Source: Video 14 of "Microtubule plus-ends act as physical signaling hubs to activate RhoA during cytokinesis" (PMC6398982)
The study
The authors use live TIRF microscopy, which shows only the part of the cell close to the glass, to follow cytokinesis regulators in dividing Drosophila S2 cells flattened on concanavalin A-coated dishes. They ask how microtubules tell the cell cortex where to contract.

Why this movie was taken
It is part of a set testing whether components of the midzone (the microtubule array between the separating chromosomes) influence where regulators are found elsewhere in the cell. Klp3A, the Drosophila kinesin-4, works with the microtubule bundler PRC1 (Feo) at the midzone; here it was depleted by RNAi. Cells express Polo kinase tagged with EGFP, shown in a single greyscale panel; there is no separate microtubule marker. Earlier work reports Polo on interphase microtubules in Drosophila cells. Frames 5 s apart; the printed clock (min:s) runs from 00:00 to 09:35. The paper does not say which event 00:00 marks in this movie. Scale bar 5 µm.

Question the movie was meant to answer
Where is Polo-EGFP found in a dividing cell lacking Klp3A, and does this change over time?

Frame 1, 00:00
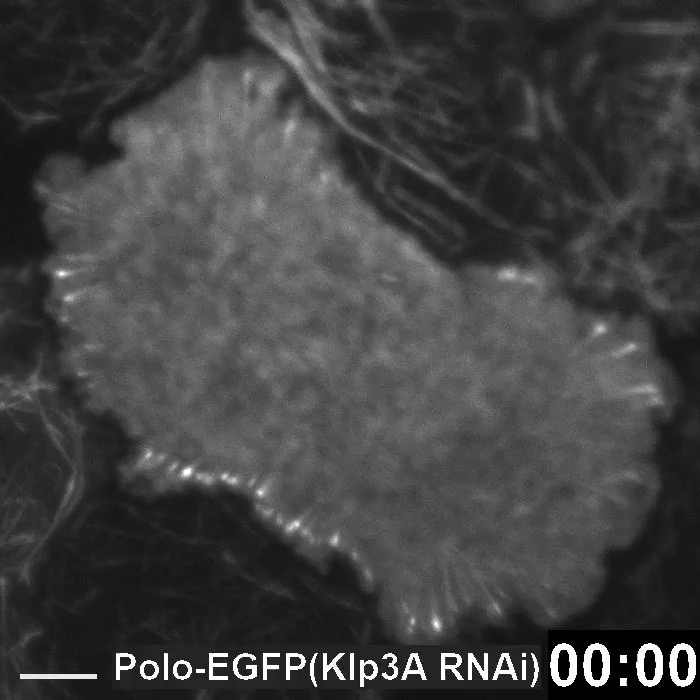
Polo is a mitotic kinase that, in anaphase, helps start cytokinesis by promoting Ect2 (Pebble) activation of RhoA, which builds the actomyosin ring. Midzone bundles and astral plus ends reaching the cortex both carry regulators. Klp3A works with Feo at the midzone, and in S2 cells depleted of it Polo accumulates there little or not at all (PMC1894651). This cell asks whether Polo still reaches the cortex.

The central cell's Polo-EGFP is largely diffuse and lacks the long filaments seen in the neighbours, whose tangled networks fit the reported binding of Polo to interphase microtubules. In other work, Map205 holds Polo on those microtubules and releases it for mitosis (PMC11682627).

Polo is also concentrated in short streaks and spots just inside the cell edge, many pointing radially. They lie at both ends and in a dense row along one flank, so there is no equatorial band. They look like the Polo-bearing astral microtubule tips of control cells in this study, which in S2 cells assemble within minutes of anaphase onset, first at poles and equator alike (PMC6784142). The cell is therefore probably already in anaphase, though no chromosomes, tubulin or recognisable midzone can be made out to confirm it. The shallow indentations on opposite sides may be an early furrow or simply its spread shape.

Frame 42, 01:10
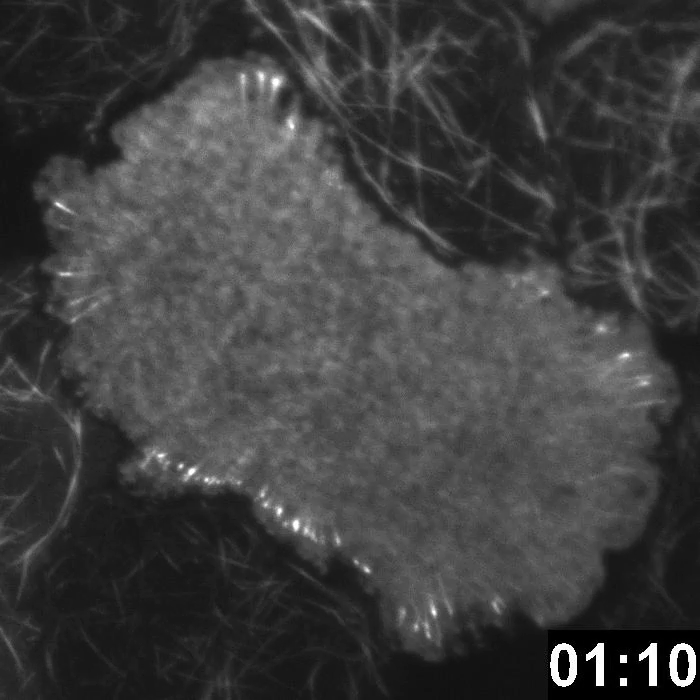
The cell has not begun to contract: over 70 s its margin stays where it was, the waist remains about 20 µm wide, and Polo gathers in no band across the middle. The waist is thus more likely spread shape than an active furrow. This does not mean the cell is before anaphase, because Polo-bearing tips precede visible contraction in control cells of this study.

The Polo sites at the edge persist, including the dense flank row and the clusters at both ends, but the streaks within them lengthen, tilt and change in brightness. Several are comet-like, with the bright end at the margin and a tail running inward. That is what astral microtubule plus ends touching the cortex would look like, with the site outlasting any one microtubule; Polo-positive sites in control cells also stay at the cortex for minutes. Adhesions or membrane folds would explain the tails and tilting less well, although there is no tubulin marker to settle it. Some of the added sharpness comes from better focus.

In a neighbour, Polo-bearing filaments, probably interphase microtubules, bend and rearrange along the shared border, so filament movement is readily detected at this sampling.

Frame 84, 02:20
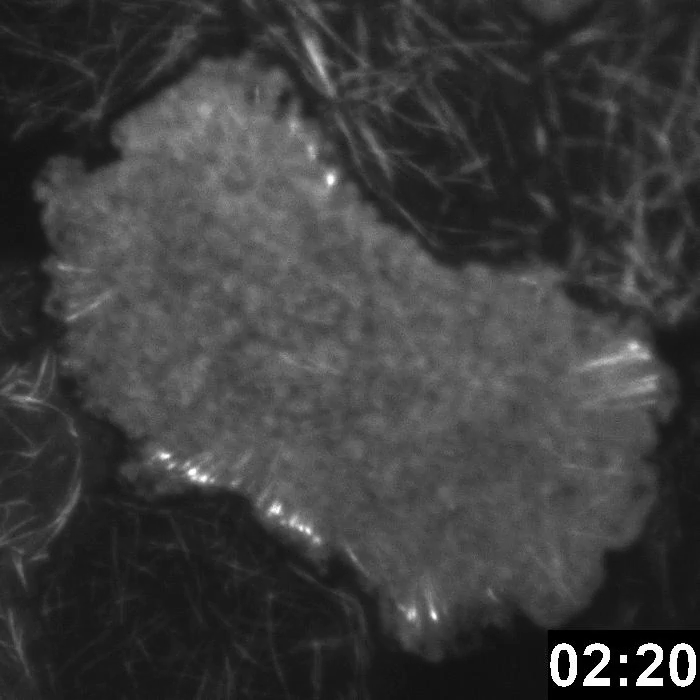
The cell's Polo is being redistributed on fibres near the glass, and the first small inward shift of the margin appears. At one end short marks have become straight fibres several micrometres long, running inward and brightest near the edge, as expected of bundled astral microtubules with Polo concentrated toward their plus ends. Faint linear traces also appear in the cell interior.

At a corner of the cell that carries two bright Polo spots, the margin has drawn in by about half a micrometre since 01:30. The rest, including both indentations, holds to within about 0.3 µm, so there is no furrow. A shift this small is only suggestive of local contraction.

Elsewhere Polo marks fade at the far end, while the dense flank row persists. On the opposite flank, spots brighten one after another toward the waist while earlier ones hold their places and dim, suggesting successive recruitment rather than one travelling spot. This could be early enrichment on microtubule tips near the future equator, but strong signal also remains at the other end, so Polo is not yet restricted there.

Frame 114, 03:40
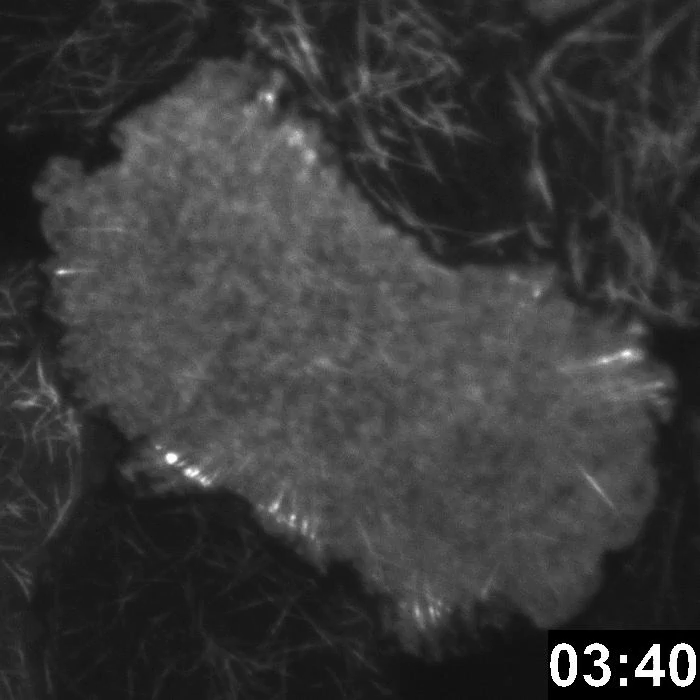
The cell keeps Polo on fibres that come and go at its periphery, while its margin begins to draw inward beside some of them. No images were taken between 03:05 and 03:40, so changes between those times cannot be ordered. A straight fibre near one tip is seen from about 02:30 to 03:05 and is absent at 03:40. At the opposite end an isolated oblique filament lies several micrometres inside the edge at 03:40; a differently placed short filament was there at about 02:40. Such free-standing lines fit Polo on dynamic astral microtubules.

At a Polo-bearing corner the margin has now moved in by roughly 0.7-0.9 µm, and at the edge of one flank, beside several Polo spots, dark notches widen where the cell has thinned or lifted from the glass. The waist is still about 20 µm wide, so this is local retraction and not furrowing.

On that flank, the bright spot nearest the waist fades and spots farther away brighten, so my earlier suggestion of early enrichment toward the future equator does not hold. Flank marks nearer the waist also dim. Polo remains scattered, with no equatorial bias yet.

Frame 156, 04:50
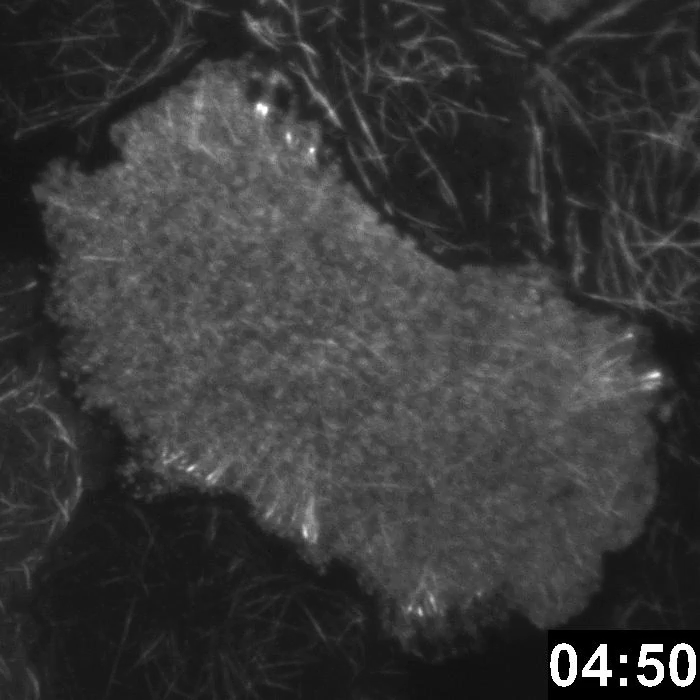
The cell's margin is now retracting locally at Polo-bearing sites, although the waist does not narrow. At the flank edge near one end, a cluster of bright Polo spots moves inward together with the margin, which has come in by about 2 µm by 04:50, and dark gaps open outside it. A Polo-bearing corner elsewhere has come in by just over 1 µm. In control cells of this study the margin likewise draws back with Polo-bearing microtubule tips at its edge, and myosin gathers at such sites, so local RhoA-driven contraction is the likely cause; neither RhoA nor myosin is labelled here.

Polo also shifts among sites. On the dense flank row, bright spots farther from the waist dim, while Polo fibres nearer the waist lengthen into a fan that converges on a bright point at the edge by 04:50, probably several astral microtubules meeting the cortex there. This hints at an equatorial bias on one side only; a faint streak at the opposite indentation around 04:15 does not last.

At the end with long fibres, the brightest Polo passes from one fibre to its neighbour, so the site outlasts individual fibres. The oblique filament holds its place until 04:45 and is gone at 04:50. Some newly visible fine fibres reflect sharper focus after 03:40.

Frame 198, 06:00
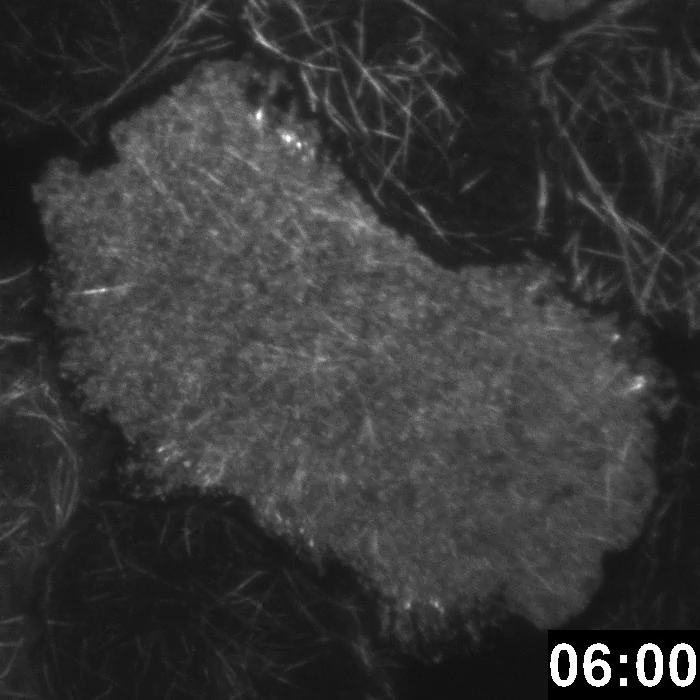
The cell retracts at several Polo-bearing sites while Polo also spreads onto fine interior filaments. By 06:00 the margin has come in by almost 3 µm at the flank corner, about 2 µm at the Polo-bearing corner and more than 1 µm at the end with the bright fibres. There the intense Polo point travels inward with the edge, trailing a short tail, and dim spotted fringes are left outside. The waist stays near 20 µm, and the dense flank row, though rich in Polo, hardly moves, so Polo at an edge does not by itself predict how far it retracts.

Thin lines multiply through the cytoplasm near the glass, most clearly in the last 25 s. A few short ones seem to meet near the cell centre by 06:00, but nothing identifies them as midzone, and no dense row of Polo bundles forms there as in a control cell of this study. Polo is probably loading onto more microtubules, or more are growing close to the glass; a small focus change could add to this.

The fan near the waist breaks up into weak spots, so the one-sided bias at 04:50 was transient. The bright end point dims only from about 06:00. A fresh filament at the opposite end strengthens from 05:25. Polo is still not confined to the equator.

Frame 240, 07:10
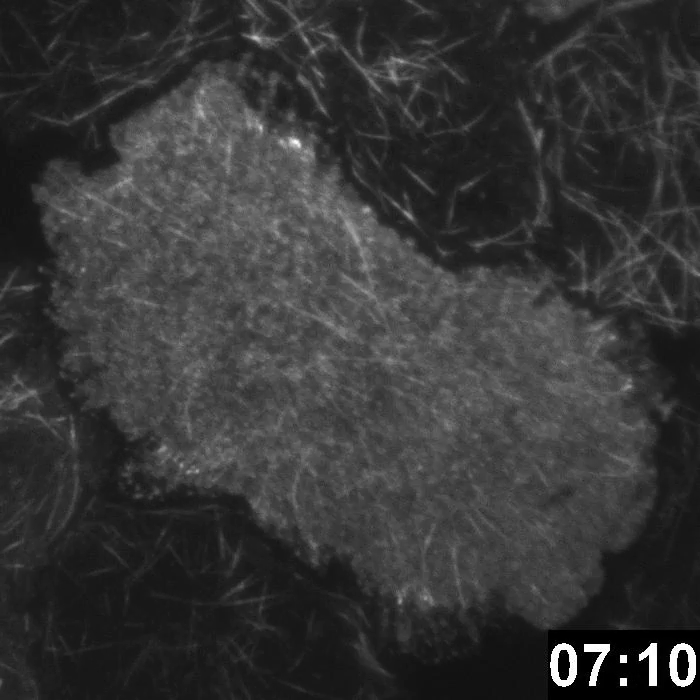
The cell keeps drawing in locally at its Polo-bearing margins, and its Polo moves further onto interior filaments. By 07:10 the margin has retracted by about 3 µm at the flank corner and a little over 2 µm at one end and at the opposite corner. The area of the cell in contact with the glass has shrunk by about 8% since the start. Both indentations and the 20 µm waist hold to within a few tenths of a micrometre, so no equatorial furrow forms.

Fibres near one end are clear around 06:10-06:20, then fade, so filaments still turn over. One oblique filament near the cell centre stays in almost the same place from about 06:20, but nothing identifies it as midzone. A gently curved filament beside the waist is present from about 06:20 and lasts about a minute; others appear near the opposite flank from about 06:55. Polo is probably decorating astral microtubules that lengthen and bend along the cortex. This fits falling Cdk1 activity after anaphase onset, when Map205 again holds Polo on microtubules (PMC11682627), though the network remains far sparser than in the neighbours.

Polo spots at the edge weaken at one end and along one flank, and the isolated filament at the opposite end fades after 06:45. A bright cluster remains on the retracting flank corner, far from the waist, so Polo still shows no equatorial restriction.

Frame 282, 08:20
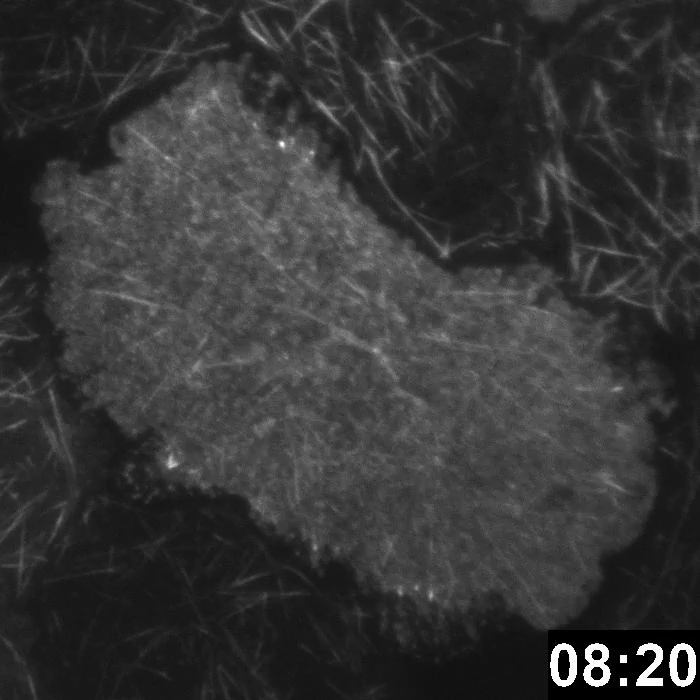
The cell carries Polo more evidently on long interior filaments, while the retraction of its margin slows without becoming a furrow. Since 07:10 the Polo-bearing edges have come in only a few tenths of a micrometre further, reaching about 3 µm at two sites and 2-2.5 µm at one end. The remaining bright edge spots still sit on the retracted margin, with dim spotted fringes outside. Both indentations hold.

The oblique filament near the cell centre persists and, from about 08:05, extends into a brighter, slightly kinked line roughly along the cell's long axis, crossing the waist region. Several overlapping microtubules probably carry Polo there. A residual midzone bundle is possible, but it is a single weak line, and the dense row of short parallel Polo bundles seen across the middle of a control cell in this study is absent.

The curved filaments beside the flanks give way to straighter ones, including one that recurs along the edge near an indentation, as expected if dynamic microtubules repeatedly enter the thin layer near the glass.

At the periphery, two clusters far from the waist shrink to one or a few spots, one of them intense by 08:20, while three other edge spots persist. Polo is thus less widespread at the edge but still not concentrated at the equator.

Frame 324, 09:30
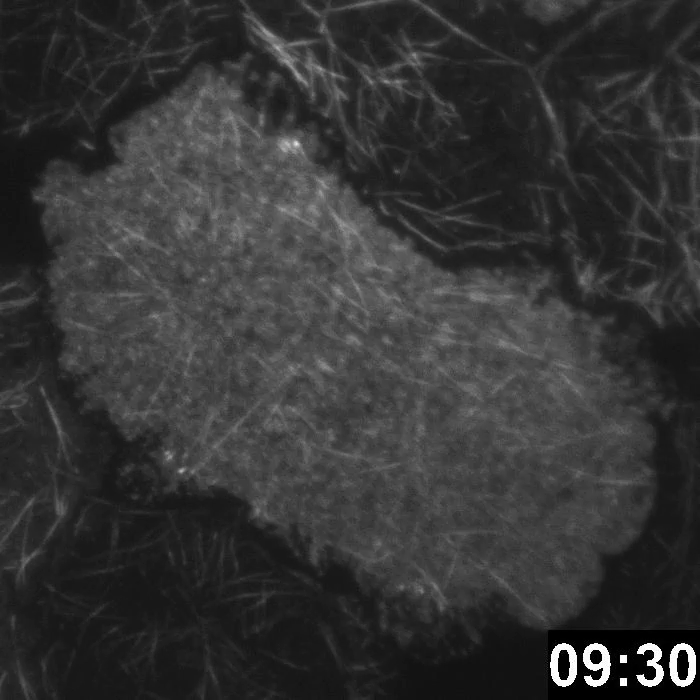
The cell's Polo continues to spread onto interior filaments, and the margin draws in a little further, to about 3 µm at three Polo-bearing sites, while the waist stays near 20 µm. The area in contact with the glass is now about 10% smaller than at the start, so the cell has contracted locally without furrowing.

The kinked central line breaks into fragments by 08:30-08:40, but short parallel filaments lie at the same place again at 08:45. Repeatedly overlapping microtubules, or a sparse bundle moving in and out of the layer near the glass, would fit; neither is a robust midzone.

From about 09:05, Polo filaments become more numerous along the flank beside one indentation. By 09:30 many in one half point inward from the periphery, and a long one runs from an edge spot toward the cell centre. These are probably astral microtubules, though they do not meet clearly enough to mark a pole. Short, thicker Polo streaks also lie around the waist, perhaps where microtubules overlap, but they are too scattered to call an equatorial band.

At the edge, Polo spots at one end fade and the row far along one flank becomes diffuse, while one cluster stays bright. The weak central signal agrees with the published loss of midzone Polo after klp3A RNAi (PMC1894651). Edge sites and retraction occur all the same.

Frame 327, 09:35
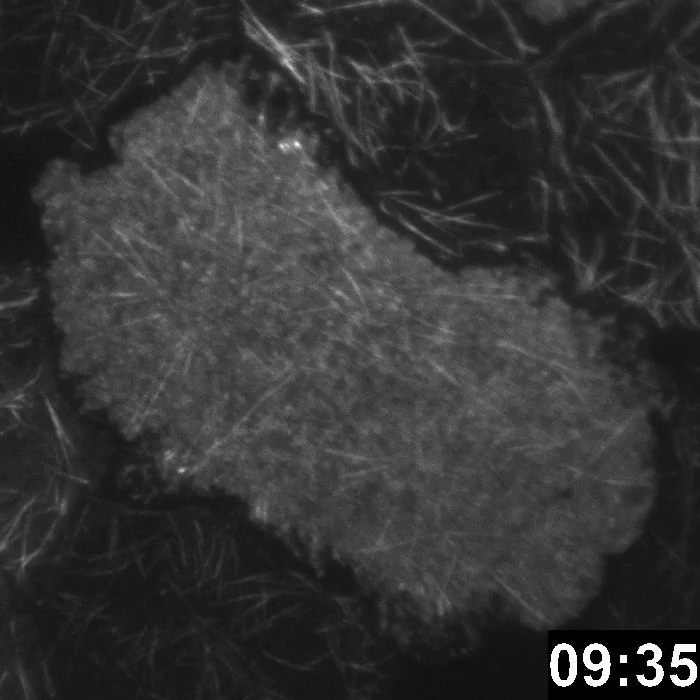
Polo-EGFP stays on scattered filaments and a few edge sites to the end of the recording, with no further change in the margin over these 5 s. The long filament running from an edge spot toward the cell centre holds its place, as do several inward-pointing ones in the same half. Others differ between the two frames, including a short curved filament that becomes clearer beside one flank. This fits individual, probably astral, microtubules turning over or moving in and out of the thin layer near the glass.

Some of the thicker Polo streaks around the waist are weaker or gone while others remain, so they do not form a stable equatorial band. The bright edge cluster away from the waist persists as two sharper spots, partly a focus effect.

Over the movie, Polo has moved from mostly peripheral streaks toward interior filaments without lasting equatorial enrichment. The margin has meanwhile retracted by about 3 µm at three Polo-bearing sites, with Polo riding on the moving edge, while the waist has not narrowed. Polo can thus still occupy probable astral tips, where the cortex draws in, after Klp3A RNAi. Whether the missing equatorial pattern reflects Klp3A loss, or simply the time recorded, cannot be decided from this cell alone.

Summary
Polo helps activate Ect2 and RhoA in anaphase, and microtubules bring regulators to the cortex. Klp3A normally works with Feo at the midzone. At 00:00 this Klp3A-depleted cell holds Polo diffusely and in streaks and spots at its edge, much like the Polo-bearing astral microtubule tips of control cells, so it is probably already in anaphase. By 02:20 Polo lies on straight fibres several micrometres long at one end, and fibres then come and go at more persistent edge sites (no images exist between 03:05 and 03:40). From about 02:00 at one corner, 04:00 at one flank and 04:50 at one end, the margin draws inward at Polo-bearing sites, reaching about 3 µm by the end. Bright Polo rides on the moving edge, and the cell's contact area shrinks by about 10%. The waist stays near 20 µm, so no furrow forms. A Polo fan near the waist at 04:50 is gone by 06:00. Interior filaments multiply from about 05:35, partly helped by sharper focus, edge clusters shrink by 08:20, and at 09:35 Polo is on scattered filaments and a few edge spots.

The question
After Klp3A RNAi, Polo-EGFP still reaches the cortex on probable astral microtubule tips, and the cortex can still retract there. This fits the report that cortical tips assemble and signal without midzone-localised Polo (PMC6784142). Its placement changes over time: edge streaks (00:00), longer fibres (02:20), then more interior filaments and fewer edge sites (06:00-09:35). No dense central row of Polo bundles appears, unlike in a control cell of this study, in agreement with the loss of midzone Polo after klp3A RNAi (PMC1894651). However, two other control cells also show little midzone Polo near the glass, so its absence here is only suggestive. Polo does not become restricted to the equator, but in S2 cells such patterning takes about 10 minutes from anaphase onset, and onset is not marked here. Without chromosomes, tubulin or a depletion check, an effect of Klp3A loss on patterning cannot be established.

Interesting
1. The margin retracts at several Polo clusters, which move inward with it at roughly 0.5-0.7 µm per minute. Active RhoA and myosin gather at such sites in control cells, so local contraction is likely. Yet the Polo-rich flank row barely moved; firmer adhesion or weaker signalling there could explain it. Confidence: high for the retraction, moderate for the cause. Test: image Polo with myosin and a RhoA sensor in Klp3A-depleted cells, with and without Polo inhibition.

2. Some edge sites outlast individual fibres (02:20-04:50). Microtubules may be repeatedly captured there, or follow one another along the same track. Confidence: moderate for the persistence, low for capture. Test: add tubulin and EB1, then briefly depolymerise microtubules.

3. Polo gradually gains interior filaments (06:00-09:35). In mitotic exit PP2A-Tws restores Map205-dependent binding of Polo to microtubules (PMC11682627), or microtubules may simply grow nearer the glass; focus contributes. Confidence: moderate for the gain, low for the mechanism. Test: add cyclin B and tubulin reporters, and deplete Map205 or Tws.

